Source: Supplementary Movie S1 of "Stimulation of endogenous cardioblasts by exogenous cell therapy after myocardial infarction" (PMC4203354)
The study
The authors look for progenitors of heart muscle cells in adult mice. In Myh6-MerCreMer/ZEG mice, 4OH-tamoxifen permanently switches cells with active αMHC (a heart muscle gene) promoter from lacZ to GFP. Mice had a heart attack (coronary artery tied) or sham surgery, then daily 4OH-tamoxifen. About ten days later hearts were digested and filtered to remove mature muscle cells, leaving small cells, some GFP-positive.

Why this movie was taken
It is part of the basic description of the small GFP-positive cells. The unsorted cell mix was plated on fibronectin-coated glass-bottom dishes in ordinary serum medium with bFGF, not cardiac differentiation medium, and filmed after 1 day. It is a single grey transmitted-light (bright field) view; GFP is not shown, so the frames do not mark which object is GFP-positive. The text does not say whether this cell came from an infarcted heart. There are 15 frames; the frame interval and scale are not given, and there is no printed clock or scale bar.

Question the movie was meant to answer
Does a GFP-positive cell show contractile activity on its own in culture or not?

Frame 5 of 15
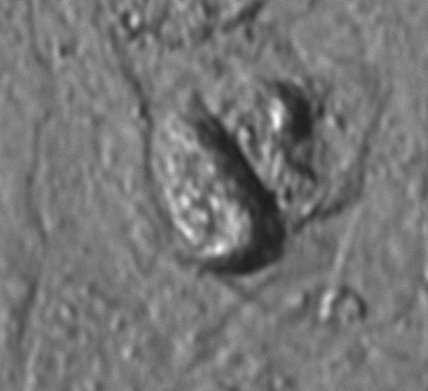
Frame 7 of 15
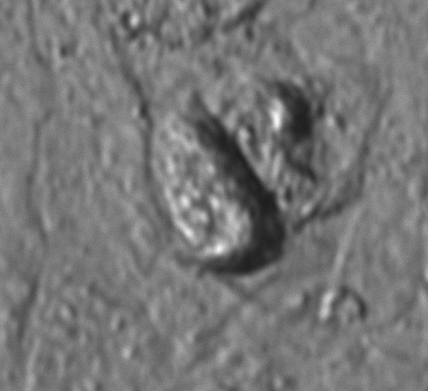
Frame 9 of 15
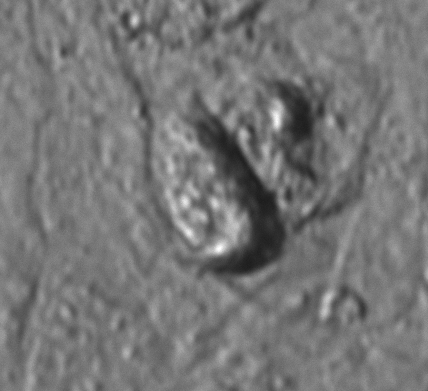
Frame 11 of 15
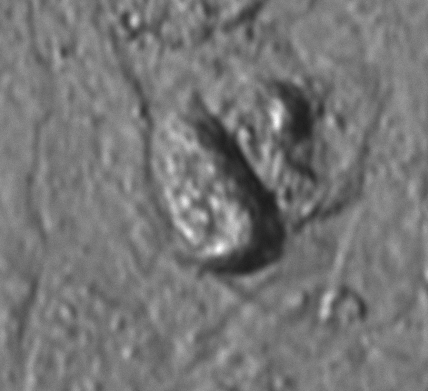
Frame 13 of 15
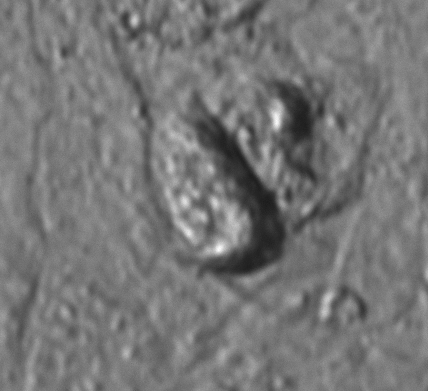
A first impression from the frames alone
An unpaced small heart-derived cell makes one brief, reversible contraction. Seen in frames, as recorded in my notes: the cell is at rest in frame 8, its ends and granules move inward in frame 9 (about 0.5% average shortening along the long axis), and they are back in place in frame 10, while the spread cells farther away hold still. The movement is hardly visible by eye on the contact sheet, so it rests on comparing positions frame by frame. Established: a local inward movement with full recovery is what a calcium-triggered actin-myosin cycle produces, and healthy adult ventricular cardiomyocytes usually stay quiet without pacing. Inference: the cell has some working contractile apparatus and probably an internal trigger, after only one day in a medium that does not push cardiac differentiation. Its GFP status is not shown.

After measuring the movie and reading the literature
One tiny twitch in a small heart cell
In a 15-frame movie, a small green-labelled cell from an adult mouse heart shortens by less than one percent in a single frame and springs back, which fits the weak spontaneous beating that the authors filmed it to show.

The movement is real: 1 event in 1 cell, in frame 9 of 15. After removal of whole-field jitter, the long axis of the granular cell shortens by 0.58% and the cell widens by 0.20%; the other 14 frames stay within 0.1%. Other masks and references give -0.60 to -0.79%. Refocusing and brightness explain under 2% of the change. The MPEG copy carries the same event but is not independent.

Some results go against a clean, symmetrical twitch. The lower end moves most (0.39 px, also 0.35 px sideways), the upper end only 0.16 px. Of 25 off-cell control ellipses, two passed three SD in frame 9, although none came near the cell's fifteen. A patch beyond the lower tip also moves. Debris touching the cell moves less than 0.1 px, so a pull from that side is unlikely.

What is seen is a local, reversible shortening. What is not tested is its cause: no calcium, voltage, blocker, frame interval or non-beating control is available. An active, internally triggered twitch is the best reading (about 0.85). Fig 2A left settles one question that the first reader left open: the candidate is the GFP-positive cell. From its scale bar I estimate 16 by 8.5 um, so the shortening is about 0.1 um.

The only other cell, Movie S2, does not repeat the shortening. It shifts sideways by 0.45-0.59 px in frames 3, 6 and 9, with similar patterns, and hardly changes shape. In frame 3 debris below it moves as well; in frames 6 and 9 it does not move more than usual. This supports recurrent motion in that cell, not contraction by itself.

None of this is new. The paper reports that 7 of 66 GFP-positive cells had 'weak spontaneous contractions' within two days without differentiation medium, plots that count and offers this movie as the example. It also draws the inference that the cells are already committed. Supp Figs 1, 5 and 6 add no contraction data. Small cells from myocyte-depleted adult mouse hearts that beat without inducers are also known as atypically shaped cardiomyocytes, with onset at a few days; adult HSA-positive myocytes did not contract.

Identity stays open. The authors could not fully exclude carried-over small myocytes and argued from small size and round shape. This cell is small but elongated; that weakens half of the argument for this one cell and does not show that it is a myocyte. The finding is confirmed, already reported, and ranks low.

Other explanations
1. Stage jitter, focus flicker or compression: about 2%. Jitter was removed, focus and gain explain 1.6%, and the event is in both file versions. 
2. Passive pull by something attached: about 8%. For: the lower end moves more, with a sideways part, and a patch beyond the tip moves too. Against: debris is nearly still, off-cell z scores never approach the cell's, and ends move toward each other. 
3. Non-muscle event (blebbing, non-muscle myosin, injury): about 5%. Full recovery in one frame argues against hypercontracture, but the frame interval is unknown. 
4. Real twitch of a carried-over small or immature myocyte (concerns identity, so not exclusive with the above): open. The authors 'cannot 100% rule out' this but call it unlikely because the cells are >10-fold smaller and 'round and not rod-shaped'. Supp Fig 1 shows round green cells in fresh preparations and large rods in undepleted myocytes. The S1 cell is elongated but small (16 x 8.5 um) and was a day in culture.

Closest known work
Nearest: PMC4203354 (opened), the source: same cell, same claim; only the sub-percent measurement is added here. 
PMC9313223 (opened): atypically shaped cardiomyocytes from cardiomyocyte-removed adult mouse ventricles, about 10 um at isolation, beat without inducers after a few days; later onset, called a subpopulation of or immature cardiomyocytes. 
PMC5264617 (opened): same cells, beating within 3-5 days. 
PMC6619826 (opened): adult HSA+ small mononucleated cardiomyocytes failed to contract in culture; neonatal ones did. 
PMC2933247 (opened): spheres from dedifferentiated rodent myocytes beat; later and multicellular. 
PMC4252891 was tried but is not available.

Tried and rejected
Tested and rejected for S1: drift, focus or gain change, repeated frames, compression, a second beat at frame 12, motion of the neighbouring debris, uniform shrinkage (11% of variance against 24% for affine). 
Timing: the S1 MPEG only repeats the 15 frames, so gives no interval. 
S2 as shortening: rejected, strain about -0.1%. Correction to my first version: S2 frame 3 (0.45 px) correlates with frames 6 and 9 (0.63, 0.54; 6 against 9, 0.78), so three frames share a pattern; in frame 3 debris below moved 1.9 px, so a shared pull is possible there, but in frames 6 and 9 that debris stayed at its usual level.

